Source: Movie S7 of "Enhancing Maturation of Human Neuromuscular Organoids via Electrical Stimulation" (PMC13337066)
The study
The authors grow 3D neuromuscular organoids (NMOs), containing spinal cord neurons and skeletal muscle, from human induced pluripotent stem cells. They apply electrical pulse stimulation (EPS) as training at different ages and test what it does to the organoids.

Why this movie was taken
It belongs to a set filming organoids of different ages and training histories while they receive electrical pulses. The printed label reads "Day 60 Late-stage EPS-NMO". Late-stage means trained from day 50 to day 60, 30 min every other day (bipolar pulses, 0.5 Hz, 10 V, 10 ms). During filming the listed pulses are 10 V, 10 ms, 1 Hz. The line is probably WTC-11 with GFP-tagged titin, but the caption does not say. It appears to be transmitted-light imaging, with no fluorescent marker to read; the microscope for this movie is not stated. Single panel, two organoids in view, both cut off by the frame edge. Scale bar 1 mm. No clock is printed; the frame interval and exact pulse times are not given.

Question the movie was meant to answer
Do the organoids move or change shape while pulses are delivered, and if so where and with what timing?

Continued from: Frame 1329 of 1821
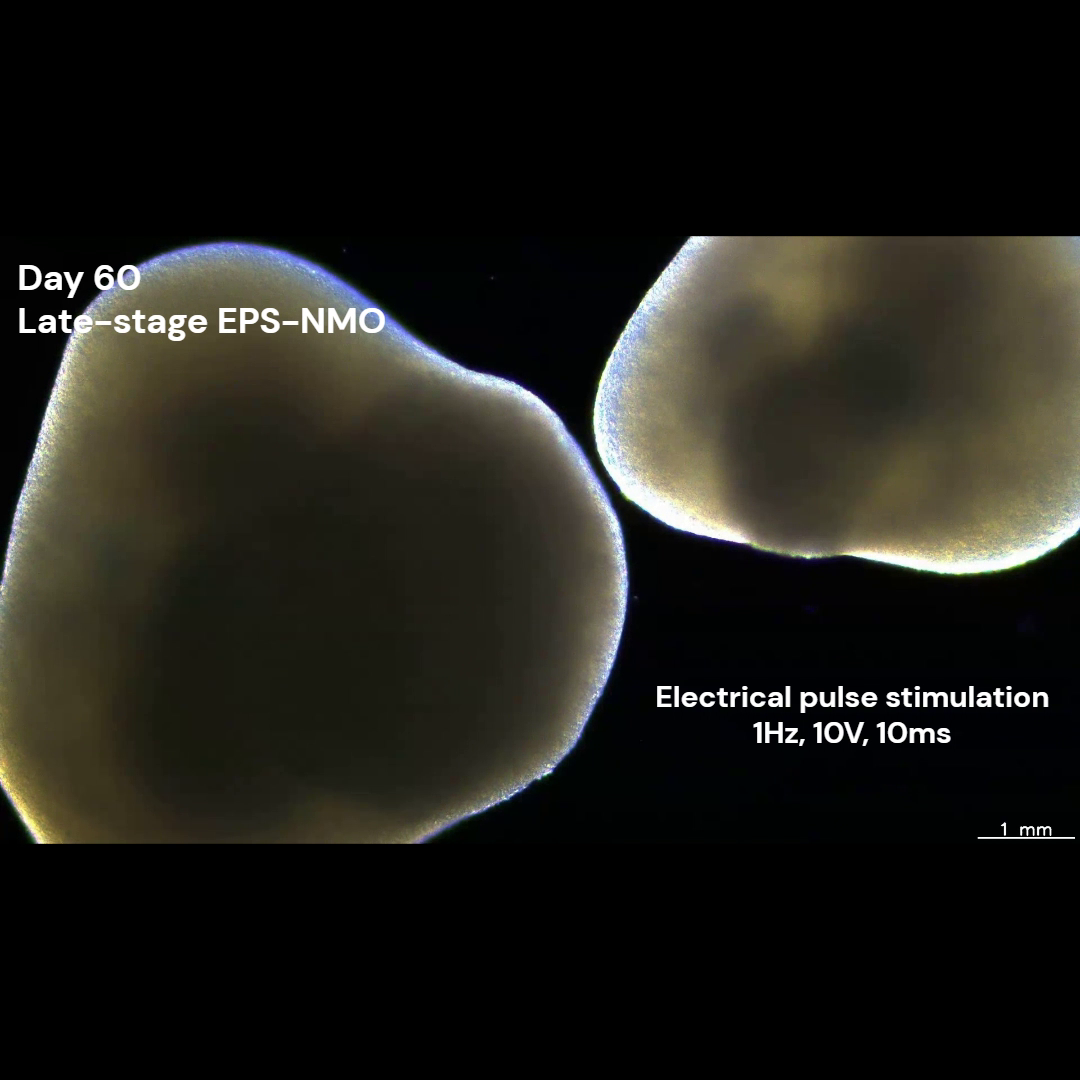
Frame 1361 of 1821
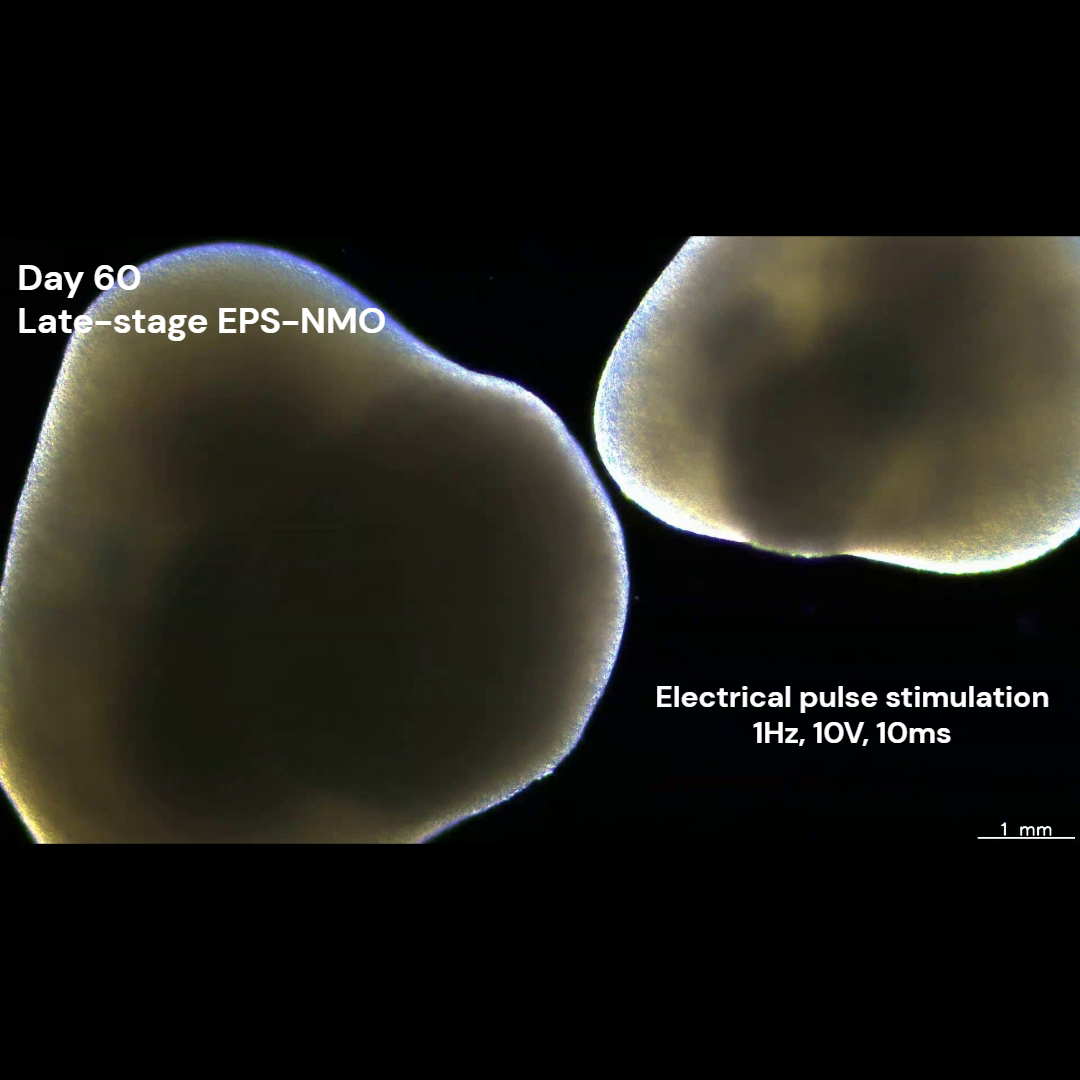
The muscle in both organoids completes one more twitch and begins another, each when the 30-frame rhythm predicts. The larger organoid's convex flank peaks near frame 1333, eases back by about 20 µm by 1349, rests to 1357 and is out again by 1361. The neighbour's free lower edge draws inward by about 10 µm on the same beats. Five successive onsets from about 1240 to 1360 now span close to 120 frames, so the mean cycle is about 30 frames in both tissues.

NMOs elsewhere form spinal networks resembling central pattern generators and show nerve-controlled contractions [PMC8782584], so intrinsic beating is conceivable. An unstimulated late-stage-trained organoid filmed in the same study shows one large isolated contraction rather than a steady beat. The steadiness here, two organoids moving in step, and the absence of beating before the stimulation label all favour pulse-driven activation, through either nerve or muscle membrane.

The rest between beats again suggests that calcium in the larger organoid's muscle is cleared before the next activation.

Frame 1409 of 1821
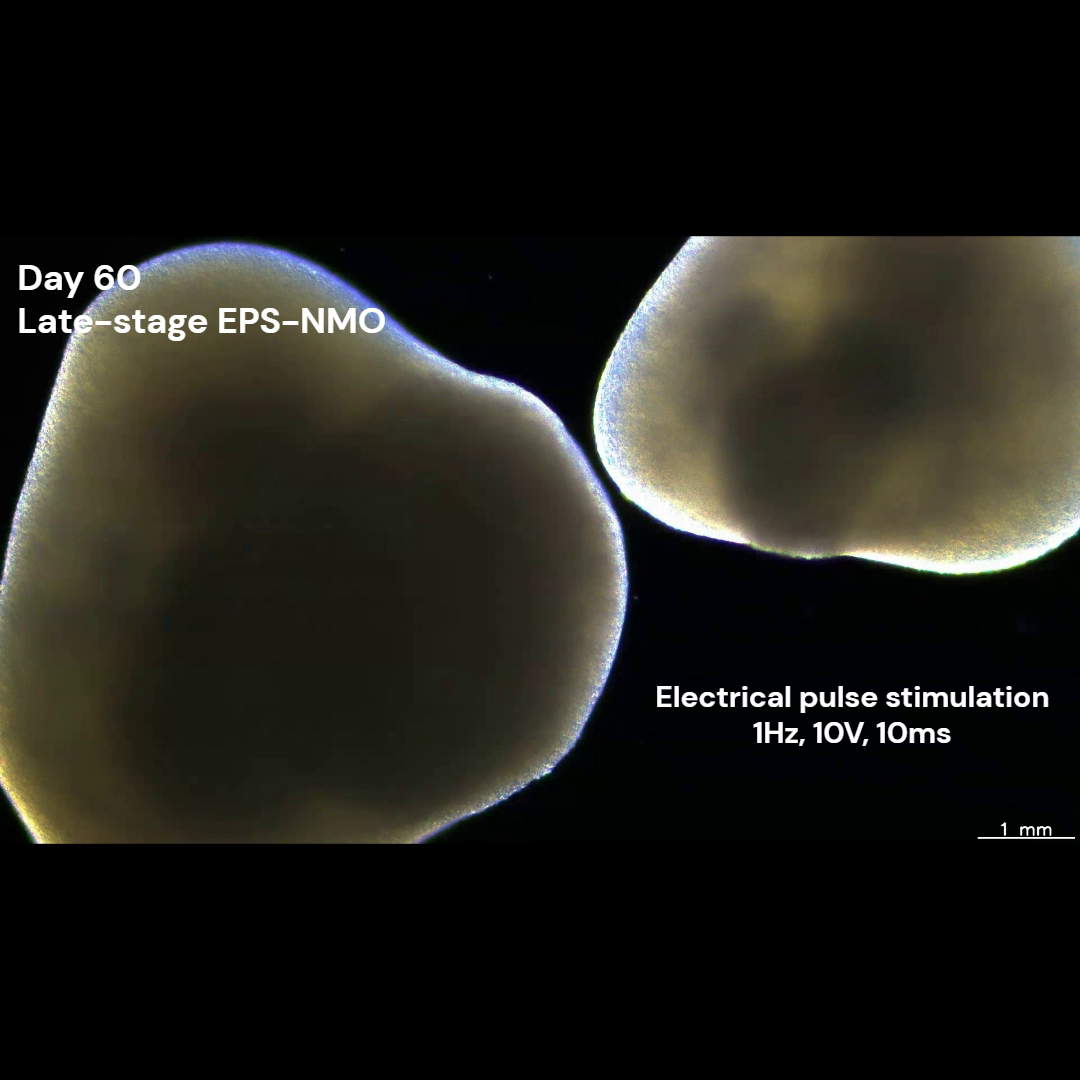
The muscle in both organoids relaxes from the twitch near frame 1361 and twitches once more on schedule, but the larger organoid does not fully return this time. Its convex flank is back at rest by 1381, moves outward by about 25 µm between 1385 and 1393, then falls only about halfway by 1401 and stays roughly 15 µm out to 1409. The far margin likewise stays pulled inward. The neighbour's free lower edge draws inward by about 11 µm and recovers most of that by 1409.

The onset falls where the 30-frame rhythm predicts, near 1390, so pacing holds. Because only the larger organoid hangs back, a field shift is unlikely. Its fibres may have held tension longer on this beat, perhaps through a second, spontaneous activation on top of the paced one, or the tissue may have caught in a slightly different position. One such beat cannot decide between these.

The same flank otherwise moves the same way each time, which suggests that each activation recruits much the same fibres, pushing on the same passive tissue.

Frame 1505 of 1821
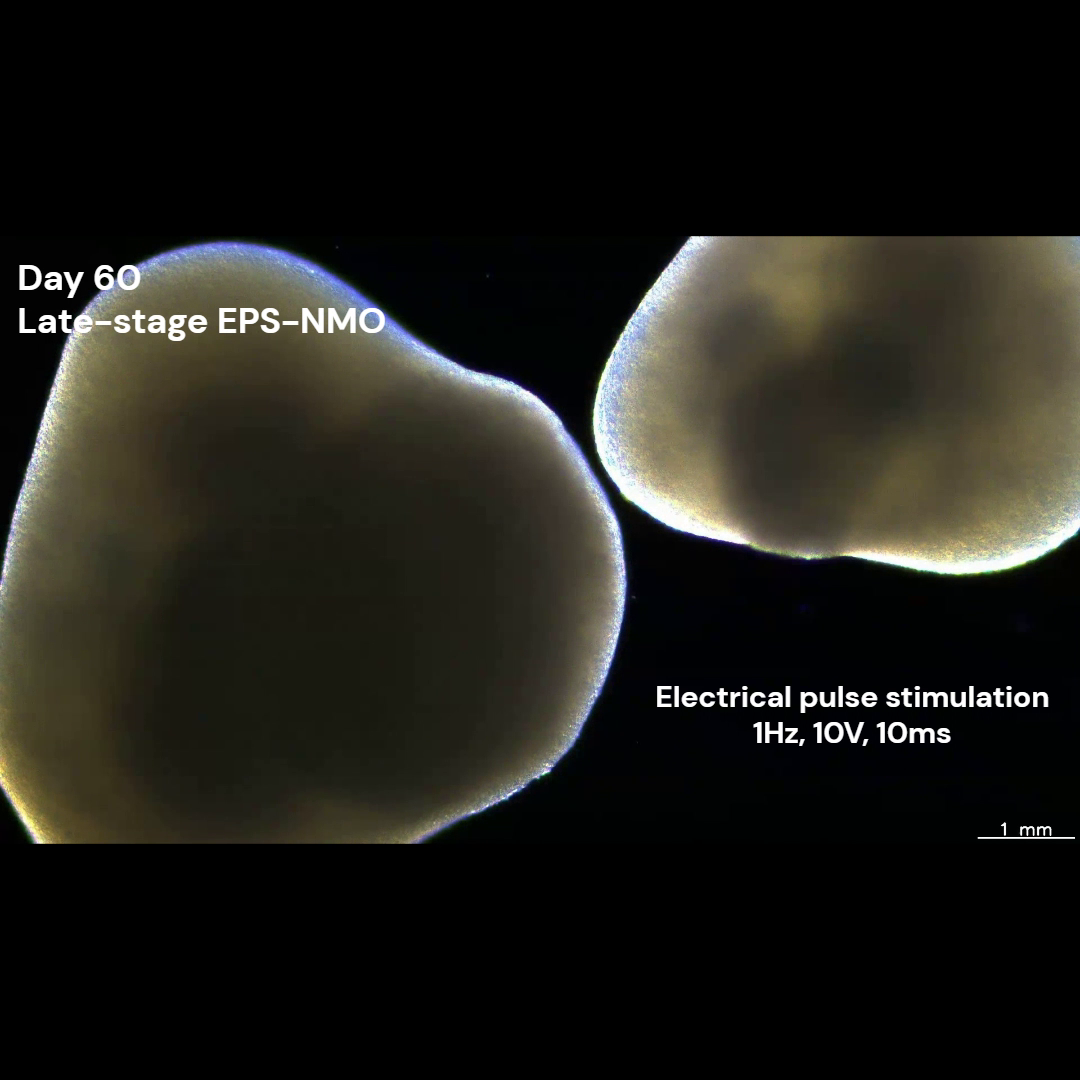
The muscle in both organoids twitches on schedule, with onsets near frames 1420, 1450 and 1480, and the larger organoid relaxes fully again. In the last beat its convex flank moves outward by about 20 µm between 1473 and 1481, eases back from 1485 to about 1497 and is quiet to 1505, while its far margin moves inward and recovers. The neighbour's free lower edge draws inward by about 10 µm by 1481 and recovers by 1505.

Every onset since about 340 now fits one 30-frame grid without clear phase drift. An intrinsic spinal or muscle rhythm would probably wander over some 38 cycles, and two separate organoids would be unlikely to share it, so an external clock, the pulse train, is the likelier pacemaker. The pulses could still act through axons or muscle membrane.

The flank's excursion remains close to the early ones after the first, which suggests that excitation and calcium release have not clearly fatigued there. The flank settles about 15 µm further in than at 1409, so the incomplete return at that point was temporary and not the start of a contracture.

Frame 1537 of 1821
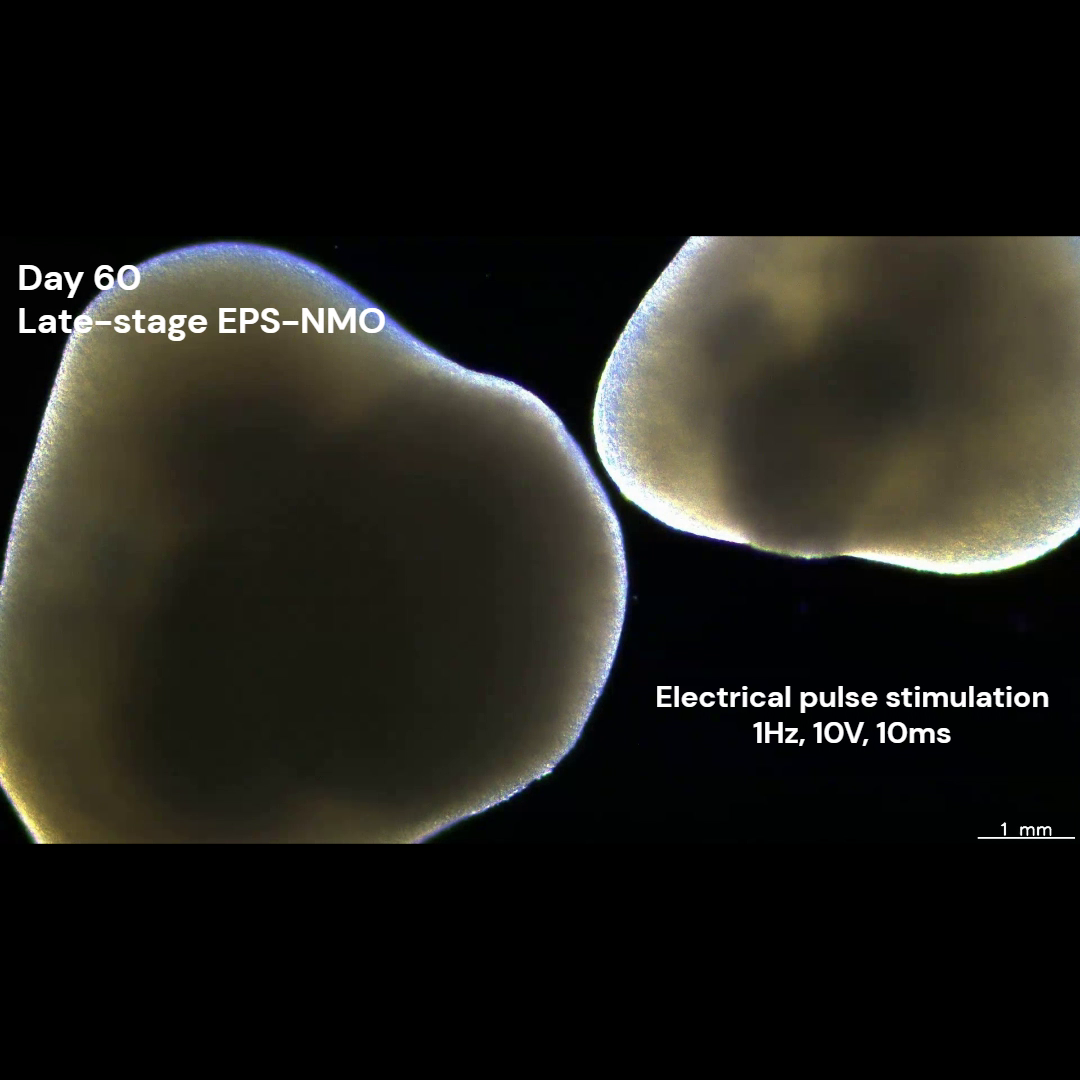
The muscle in both organoids twitches once, relaxes and is beginning another twitch as the interval ends. The larger organoid's convex flank moves outward by about 24 µm between frames 1505 and 1509, eases back by about 1525, holds to 1533 and has just started out again at 1537. The far margin moves inward by about 17 µm and recovers. The neighbour's free lower edge draws inward by about 10 µm by 1509, recovers by 1533 and starts inward again at 1537. With the onset near 1480, these make three consecutive beats that still fit the 30-frame rhythm, so no activation appears to be skipped.

The flank's rise again takes no more than about five frames and its fall 15 or more, as expected if calcium reuptake and cross-bridge detachment are slower than calcium release. The flank rests about 5 µm further out than at 1505. It could be slight residual tension, but the resting line has wandered this much before without building up.

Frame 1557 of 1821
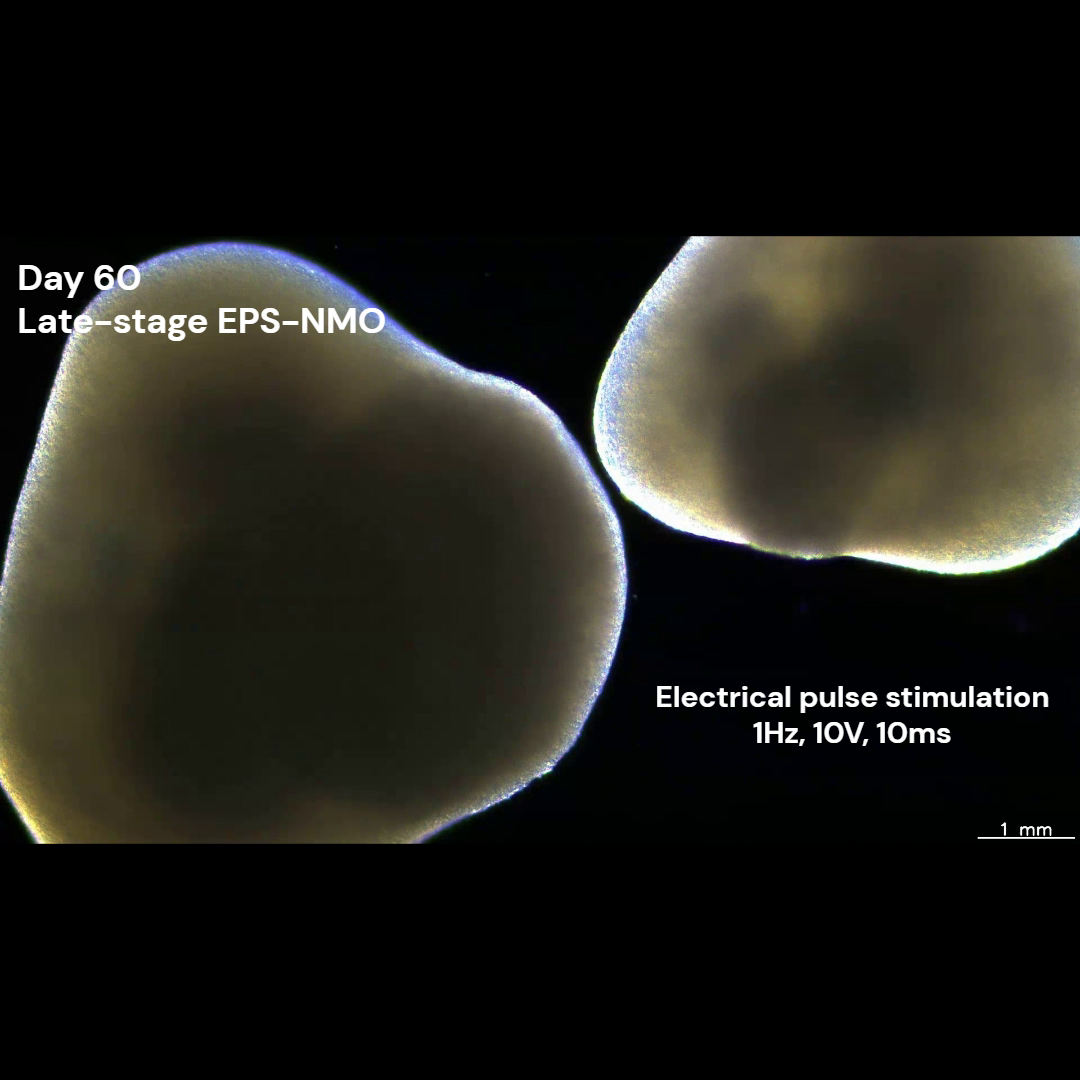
The muscle in both organoids completes the twitch that was starting at frame 1537. The larger organoid's convex flank moves a further 15 µm outward to peak near 1541, then eases back by nearly 20 µm by 1557, while the far margin is pulled inward and recovers in the same time. The neighbour's free lower edge draws inward to its limit by 1541 and recovers by about 10 µm by 1557. No second outward move interrupts the return, and the 30-frame rhythm puts the next activation near 1570, so the interval is consistent with one twitch per pulse but does not test the next onset.

The gradual return fits calcium reuptake and cross-bridge detachment letting tension fall, with stretched passive tissue helping to restore the outline. The flank ends slightly inside its position at 1537, close to the resting line of the previous cycles, so the slightly outward rest in the last note shows no sign of growing into contracture.

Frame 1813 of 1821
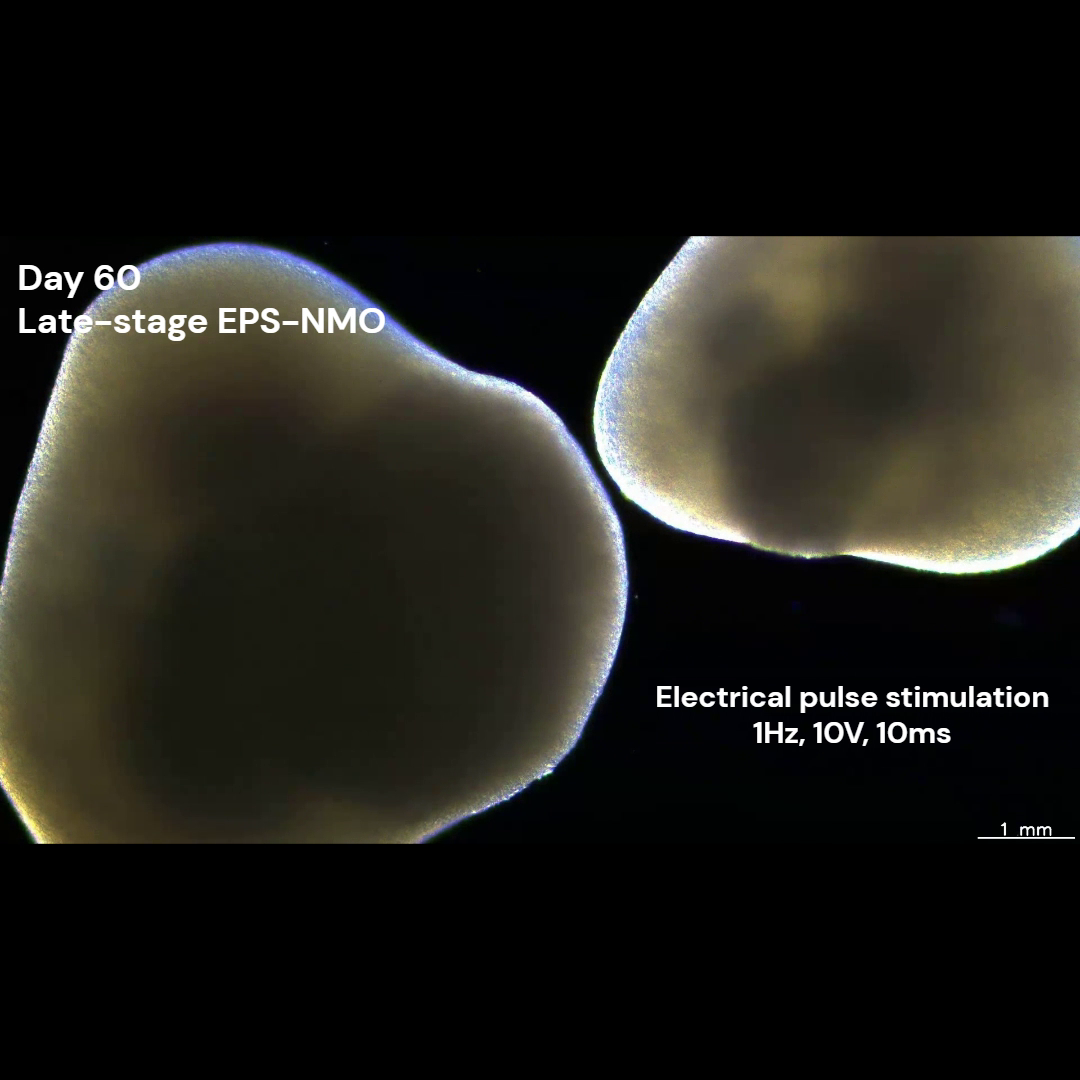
The muscle in both organoids still contracts and relaxes on the pulse rhythm near the end of the film, with a beat about every 30 frames since 1557. In the last cycle the larger organoid's convex flank eases back from frame 1785 to about 1801, then is out again by nearly 20 µm at 1805. Its far margin moves inward by about 15 µm on the same beat. The neighbour's free lower edge recovers to 1801 and then draws inward by about 10 µm by 1809. The onset fits the 30-frame grid.

The flank's resting line at 1801 nearly matches that at 1557, so calcium reuptake and cross-bridge release apparently keep residual tension from building up after nearly 50 cycles. Its excursion is only slightly below the early ones. The neighbour's excursion, about 15 µm early in the train, has fallen by roughly a third, which could be mild fatigue or a changed load on the tissue. Its lower edge also still rests about 15 µm inside its pre-pulse line.

The neighbour moves mostly as a body, so I cannot say whether its own muscle contracts or the larger organoid carries it. Without untrained organoids or a synaptic block, this film cannot credit the response to training or to motor axons.

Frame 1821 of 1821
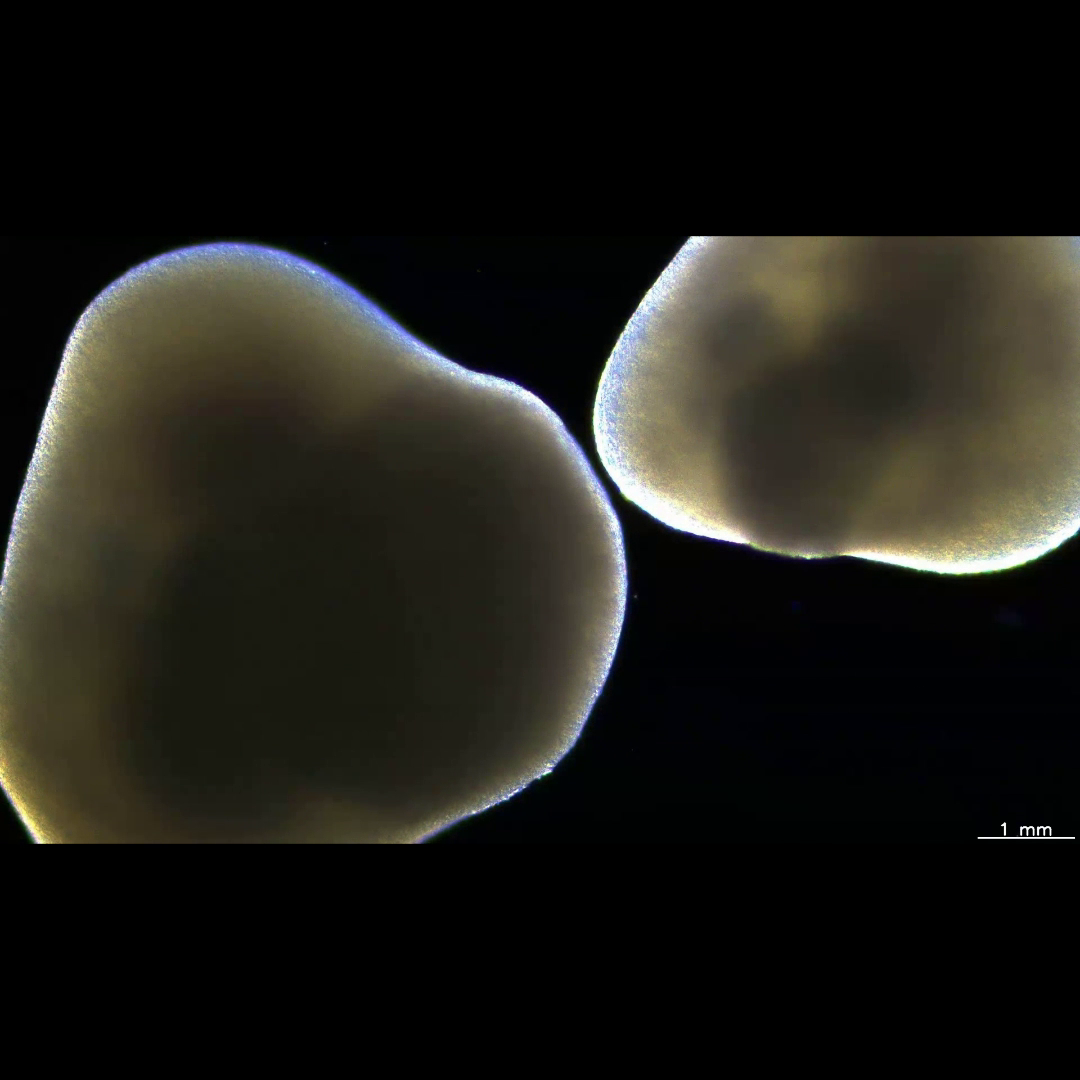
The muscle in both organoids is relaxing from the twitch that began near frame 1805. The larger organoid's convex flank eases back by about 7 µm by 1821 and its far margin recovers by a similar amount, while the neighbour's free lower edge eases outward by about 6 µm. Eight frames cover only part of the usual 15-20 frame decline, during which calcium reuptake and cross-bridge detachment would let tension fall.

The stimulation label disappears just after 1813, but the day label goes with it, so this may simply be the end of the captions rather than of the pulses. The next activation would be due near 1835, after the film ends. The movie therefore never tests whether the twitching stops without pulses, and the case for pacing rests on the regular rhythm shared by both organoids and the still baseline before the label appeared.

